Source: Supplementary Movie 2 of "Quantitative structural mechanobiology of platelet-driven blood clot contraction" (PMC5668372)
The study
The authors form clots from platelet-rich plasma of healthy volunteers by adding calcium and thrombin, and film them by confocal microscopy from the level of one platelet up to the whole network. In other experiments they add inhibitors of myosin II or of the platelet integrin αIIbβ3; none is mentioned for this movie.

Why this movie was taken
It is a second example, alongside Supplementary Movie 1, of a platelet with a single fibrin fiber at high magnification. Platelets are green (calcein) and fibrin is red (Alexa Fluor 594-labeled fibrinogen); yellow is where the two signals overlap. The paper says such a green body may be one platelet or a small aggregate. There is one panel. Clots were imaged as z-stacks (slices 0.8 µm apart) over 30–50 min; whether these frames are projections or single slices is not stated. The file has 15 frames, with no printed clock or scale bar; the frame interval is not given. The round red spots are not identified.

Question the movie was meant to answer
How do a platelet and the fibrin fiber it touches behave over time, and does either change in shape, position or brightness?

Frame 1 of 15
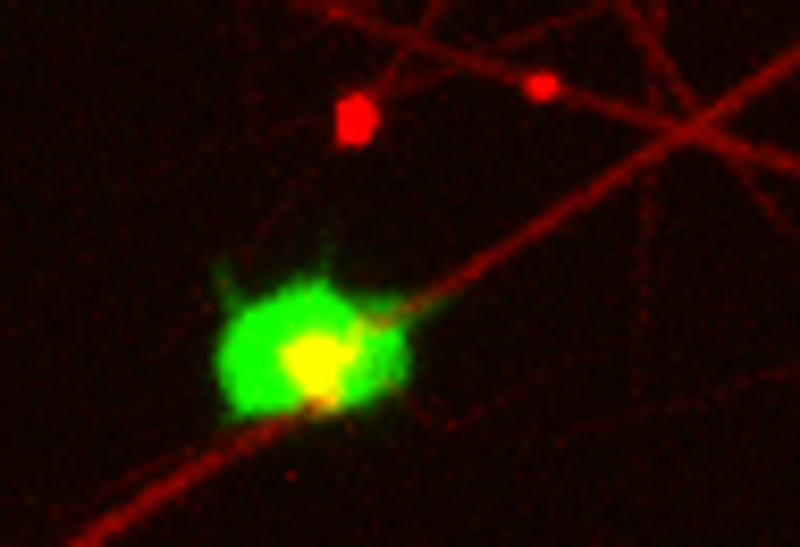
This is a living, activated platelet, or possibly a small aggregate, already engaged with a fibrin fiber in a newly formed clot. Thrombin converts fibrinogen to fibrin, which polymerizes into a branching network, and it also activates platelets. From other work, activated platelets put out actin-filled filopodia and bind fibrin through integrin αIIbβ3, which links through the cytoskeleton to myosin II, so the cell can pull on fibers and contract the clot. The movie asks what that contact does to one cell and one fiber over time.

The body retains calcein, so its membrane is probably intact. Thin protrusions point away from the fiber, and another calcein-bearing extension runs along it, suggesting that the platelet is spreading or gripping there. The fiber leaves both sides of the cell as nearly straight arms that do not quite line up, so it probably bends within the contact. Dense fibrin overlaps the cell body and is much brighter than either arm. It could be fiber already gathered by the platelet, fibrin(ogen) bound at its surface or taken up, or material lying above or below it. One frame shows neither pulling nor tension. Other fibers cross nearby, and two compact fibrin-label spots lie outside the platelet; their identity is unknown.

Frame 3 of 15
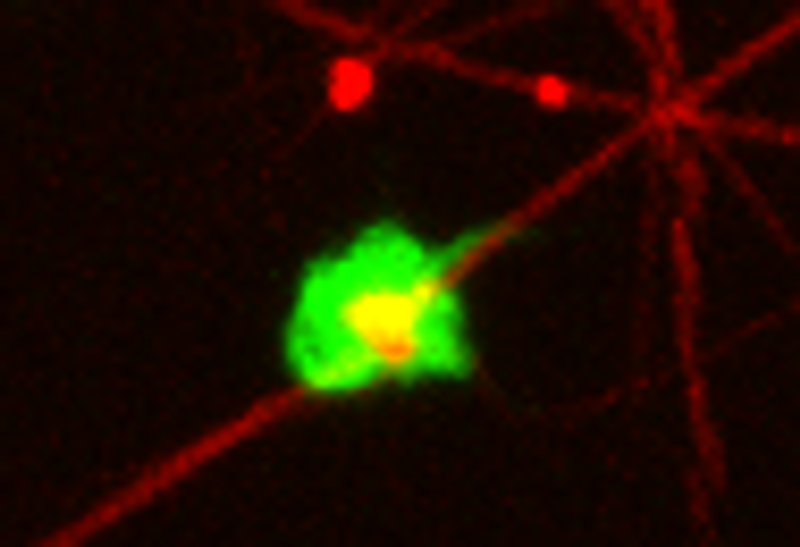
The platelet and the network junction up its fiber have drawn closer together, while the arm between them stays straight. From cell centre to junction, the distance falls by roughly a fifth. The opposite arm also stays straight, though no landmark on it shows whether the platelet slid along it or drew it in, and dense fibrin travels with the cell. The two outside spots move in different directions, so whole-field drift cannot explain this.

The platelet is probably gripping the fiber ahead and hauling it in, with myosin II pulling through actin and αIIbβ3; crawling along the fiber, or pulling by platelets elsewhere, remains possible. Its extension along that arm lengthens early, then holds, as a gripping protrusion might. A hair-thin calcein process also leaves the corner of the cell opposite the spots and runs onto a faint side fiber that curves toward it, probably a second hold. Of the two thin protrusions on the free side, one is lost and the other shrinks to a faint trace. Fibrin overlap persists without clear growth, so accumulation of reeled-in fiber is unproven. Thick fibers now reach the junction from the side, moved inward or brought into focus.

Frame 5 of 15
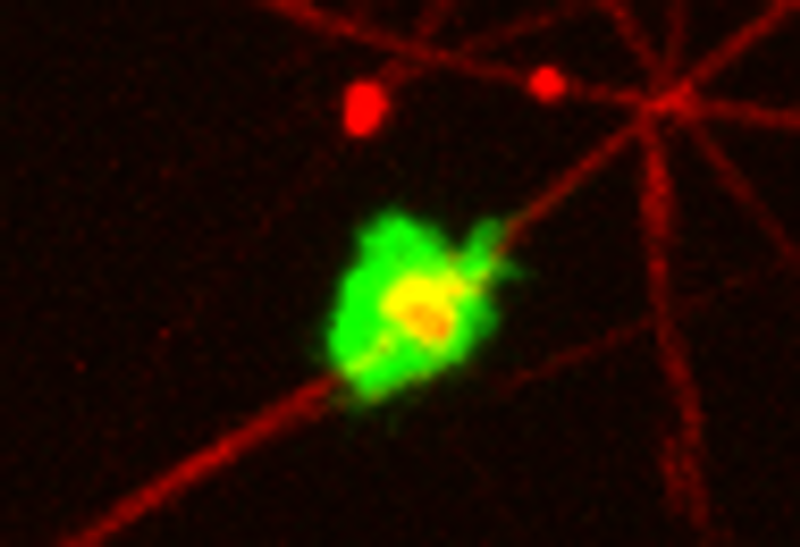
The platelet is shortening its gripping extension while its body moves up the fiber. The extension's main tip draws back slightly from the junction as the body closes on it, and the centre-to-junction distance falls by a little under a tenth, mostly in the second half of the interval. The slender extension becomes a short, forked lobe straddling the fiber. Myosin II is probably shortening actin anchored to fibrin there; the fiber's new kink beside the extension fits a local sideways pull, although crawling is not excluded.

The fiber is also coming apart behind the cell. A thin strand separates from the rear arm and passes under the side away from the spots, while the thicker strand runs up to the dense fibrin, leaving a narrow gap between them. This suggests that the arm is a bundle and that the platelet is pulling one part of it harder than the other. The lobe on that side rounds in. The side fiber that curved toward it is now straight, as if slack was taken up, but no contact with the cell is visible any longer, and focus could contribute. Dense fibrin hardly grows; it shows more clearly partly because the calcein over it is dimmer. The rest of the rear arm remains straight, consistent with tension.

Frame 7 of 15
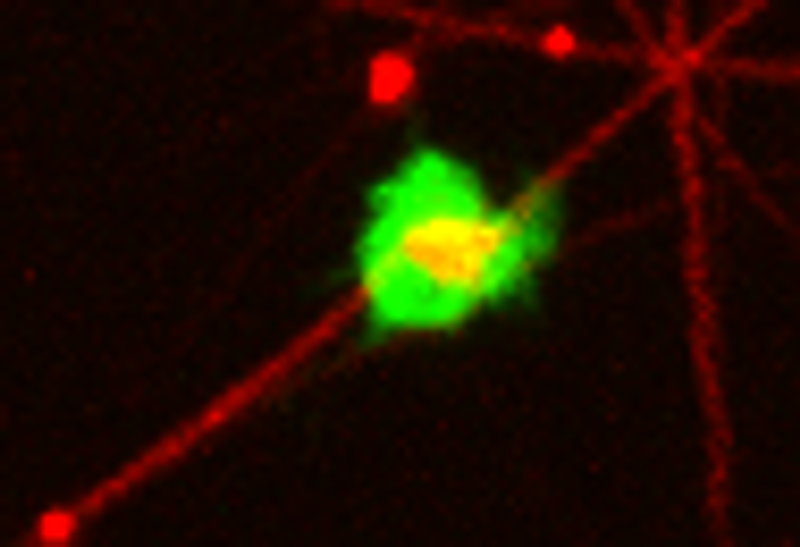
The platelet keeps advancing toward the junction, closing the centre-to-junction distance by about another tenth, mostly in the first half of the interval, and it opens a loop in the fiber behind it. The thin strand that had split from the rear arm now diverges well before the cell and curves beneath it, while the thick strand runs to the dense fibrin. The two probably form a bundle being pulled apart because the platelet grips mainly the thick part. The side fiber now reaches the cell where the thin strand ends, so the two may be one continuous fiber that the platelet has begun to bend toward itself. A new spot on the rear arm comes fully into view only at the end, so whether the platelet is crawling or reeling fiber in cannot yet be told. The thick strand and front arm become more nearly collinear, as expected under tension.

The earlier shortening of the gripping extension was not final: it reaches out again as a slender process along the fiber, then gives way to a broad, ragged lobe that meets the side fiber, probably a second hold. A thin calcein process also reaches back along the rear arm midway, and fine protrusions, probably filopodia, appear toward the larger spot and at the rear.

Dense fibrin becomes longer and somewhat larger, strengthening the case for accumulation, although reorientation could contribute.

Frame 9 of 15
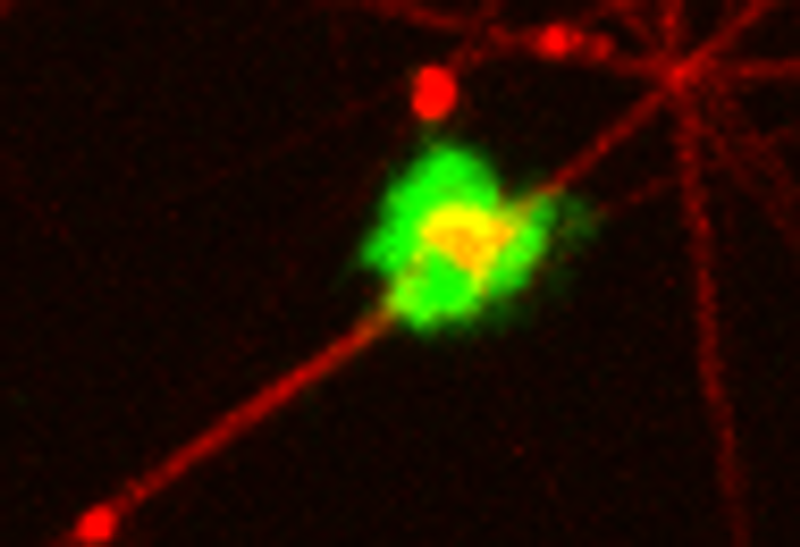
The platelet now appears to be drawing fiber in from both sides and closing the loop behind it. The span from the rear spot to the junction shortens by about 5%, mostly in the second half of the interval, with both the front and rear segments contributing. In the same half, the gap between the two rear strands shrinks to well under half its area, and the point where they part moves closer to the dense fibrin. Outside the cell both arms stay straight, but the thick strand now bends sharply where it enters, so the fiber is being kinked at the grip. Reeling-in, probably driven by myosin II through αIIbβ3, fits these changes together; recoil of a stretched fiber, tilting out of the plane or pulling by the wider network remains possible. Dense fibrin overlap does not clearly enlarge, so the drawn-in fiber may lie mainly in the collapsing loop.

The platelet's edges keep probing. It sends a slender process up the main fiber and another back along the rear arm; both largely withdraw, and a thin, ragged edge then extends toward the side fiber. The gap between the cell and the larger spot roughly halves, with a faint calcein-bearing process pointing into it, so a filopodium may be pulling the spot in, although a connected fiber could also be moving it.

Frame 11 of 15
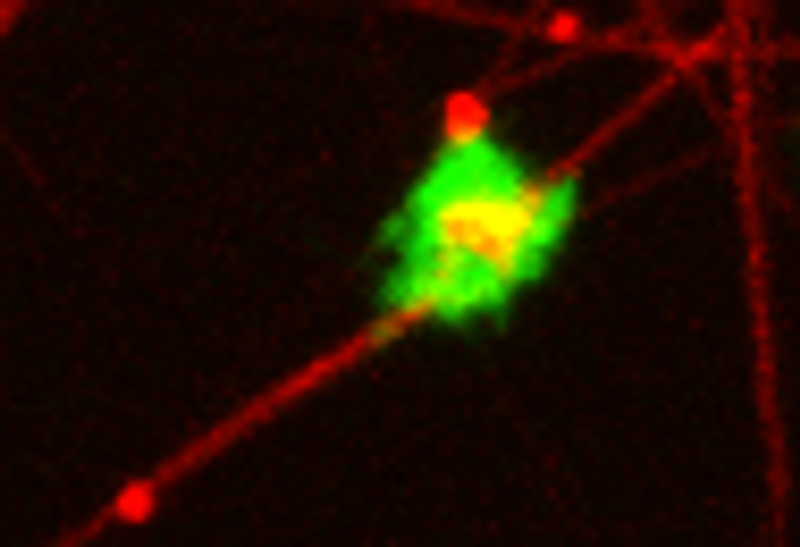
The platelet has now captured the larger spot and keeps taking up the rear arm. The spot closes on the cell mainly in the first half of the interval, then stays against a lobe that tapers to meet it, with calcein and fibrin label overlapping at the contact. This supports the filopodial pull suggested earlier, probably driven by actomyosin. Faint fibers still run from the spot into the network, so the platelet may now be pulling on those too.

The rear spot approaches the cell, shortening that segment by about 5%; the front segment barely changes, so reeling-in is visible only at the rear here. The loop between the two rear strands closes to a small slit beneath the dense fibrin. The arm stays straight outside the cell but bends more strongly where it enters, so the platelet is probably folding fiber there. A thick fiber slides away from the junction, so part of that "junction" was probably fibers overlapping or loosely linked, making earlier junction-based distances less certain.

The ragged edge toward the side fiber withdraws, while a short calcein-bearing process again lies along the rear arm, perhaps a renewed grip. The dense fibrin core does not grow, but weaker fibrin label around it increases as the loop folds in, a modest sign of accumulation.

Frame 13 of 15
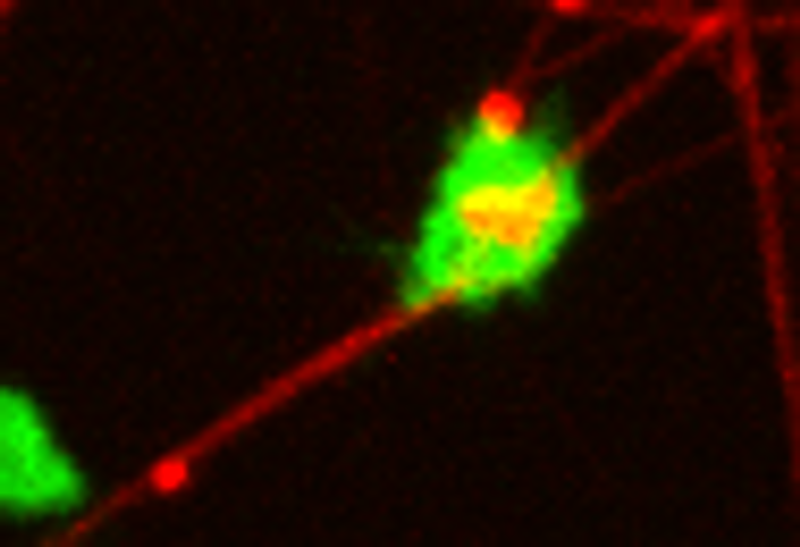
The platelet continues to take up fiber from its rear. The rear spot comes about 5% closer to the cell's fibrin-rich region, almost all in the first half of the interval, then holds as cell, spot and network shift together. The front segment does not shorten and may lengthen slightly, so the whole span changes little: as before, one-sided uptake, or sliding of the cell's grip along the fiber, fits better than symmetric reeling-in.

The cell also becomes narrower as its ragged flank withdraws, consistent with actomyosin contraction. The captured spot stays attached and overlaps more with a broadening lobe, so its contact is probably tightening, while faint fibers still tether it to the network. The process along the rear arm merges into a tapered lobe, and fine filopodia extend from the free side and near the spot. Dense fibrin shows no clear growth.

A second calcein-bearing body appears abruptly beside the rear fiber, probably another platelet or aggregate moved inward or brought into focus. It could also pull on this fiber, but no attachment is visible.

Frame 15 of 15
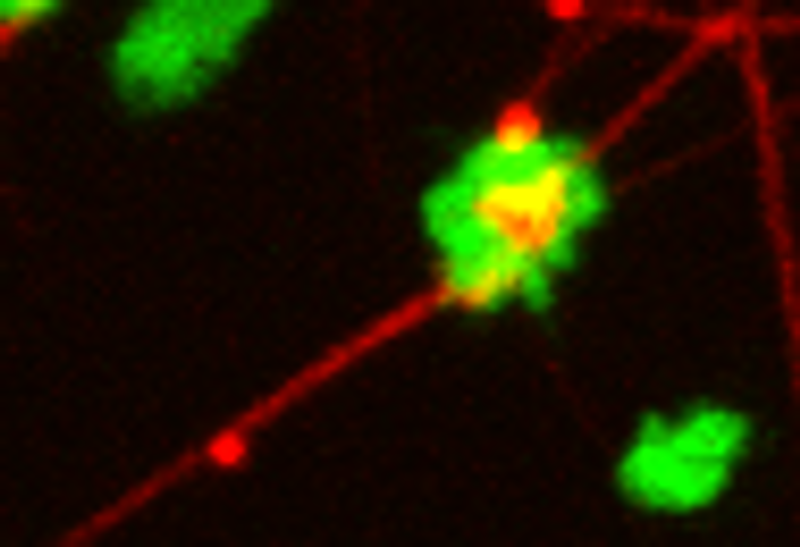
The platelet is taking up fiber mainly from its rear and crumpling it at the point of entry. The rear spot comes about 10% closer to the fibrin-rich region, faster in the second half of the interval, while the front segment changes by only a few percent at most; the whole spot-to-junction span contracts by about 8%. Because the front segment does not lengthen to match, sliding of the grip along the fiber no longer suffices. Myosin II reeling fiber in through αIIbβ3 fits better, although tilt or network contraction could contribute.

The slit between the two rear strands has closed. In its place is a bright, bent knot of fibrin where the rear arm enters, while both arms outside the cell stay straight. The platelet has probably folded the drawn-in fiber there; the main deposit changes shape without clear growth. The rear lobe draws in and the cell rounds up. The captured spot also moves inward, still tethered to the network.

A curved filopodium on the free side gives way to a broad lobe. Another lobe points along a faint fiber toward a newly visible platelet or aggregate, a possible mechanical link. Other bodies also appear abruptly, as if through depth, while the one beside the rear fiber leaves view without visibly attaching.

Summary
Thrombin makes fibrin and activates platelets. From other work, platelet filopodia grip fibrin through integrin αIIbβ3, linked by actin to myosin II, and pull fibers toward the cell body, contracting the clot (PMC8394358, PMC10449797). Times are frame numbers because no interval is given.

In frames 1–9, this calcein-retaining platelet (or small aggregate) moved up its fiber. The distance from cell to network junction fell by roughly 35–40%, while a leading extension repeatedly lengthened, shortened and reformed. Drift does not explain this, but crawling could contribute. From about frame 4 a thin strand split from the rear arm and passed under the cell, forming a loop that opened until frame 8, then closed by frame 14 and left a bent fibrin knot at the rear entry in frame 15. Over frames 9–15, a spot on the rear arm came almost 20% closer to the cell while the front segment changed little overall, and the spot-to-junction span shortened by about 12%. Uptake of fiber with folding at the grip, probably by actomyosin, is the likeliest explanation. A larger spot met the cell by frames 10–11 and stayed attached. By frame 15 other platelets or aggregates had appeared.

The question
The movie answers this largely for position and shape: the platelet advances along the fiber (frames 1–9), changes its protrusions throughout and rounds somewhat at the end (frame 15). The fiber's arms stay nearly straight outside the cell, but it kinks ahead of the cell near frame 5, splits into a loop behind it, and bends and crumples at the rear entry. Brightness changes more slowly. Fibrin label on the cell rises mostly before frame 12, by about a fifth to a half depending on where its edge is drawn, while the arms and outside spots do not brighten in step; saturation makes this a minimum, and unknown depth and added fiber over the cell limit its meaning. Calcein dims modestly. Supplementary Movie 1 shows a similar pattern: a loop beside the cell is drawn down to a stub while fibrin builds up on the cell. Without inhibitors or force readings, the movie supports active pulling but cannot establish myosin II or αIIbβ3 as its cause.

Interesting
First, the rear arm splits and its loop then collapses at the grip. The platelet may pull one part of a bundle and later fold in the rest; alternatively, the thin strand may be a separate fiber, continuous with the side fiber. Confidence is high for the loop closing, low for which strands connect. Three-dimensional tracking with photobleached marks on each strand would tell.

Second, the front segment shortens mainly before frame 9 and the rear segment afterward. Grips may alternate along a fiber. A published model uses hand-over-hand pulling, and its authors note that repeated pulls by one filopodium have not been distinguished from pulls by several (PMC10449797). Confidence is moderate for late rear uptake but low for alternation, because no rear landmark exists early and the junction partly rearranges. Labelled actin with photobleached marks on both arms would test it.

Third, the larger spot approaches, is met by a faint process and stays attached while still joined to thin fibers. A filopodium may recruit fibrin beyond the main fiber. Confidence is high for contact, low for filopodial pulling. Faster imaging with labelled membrane or actin, plus αIIbβ3 blockade, would test this.

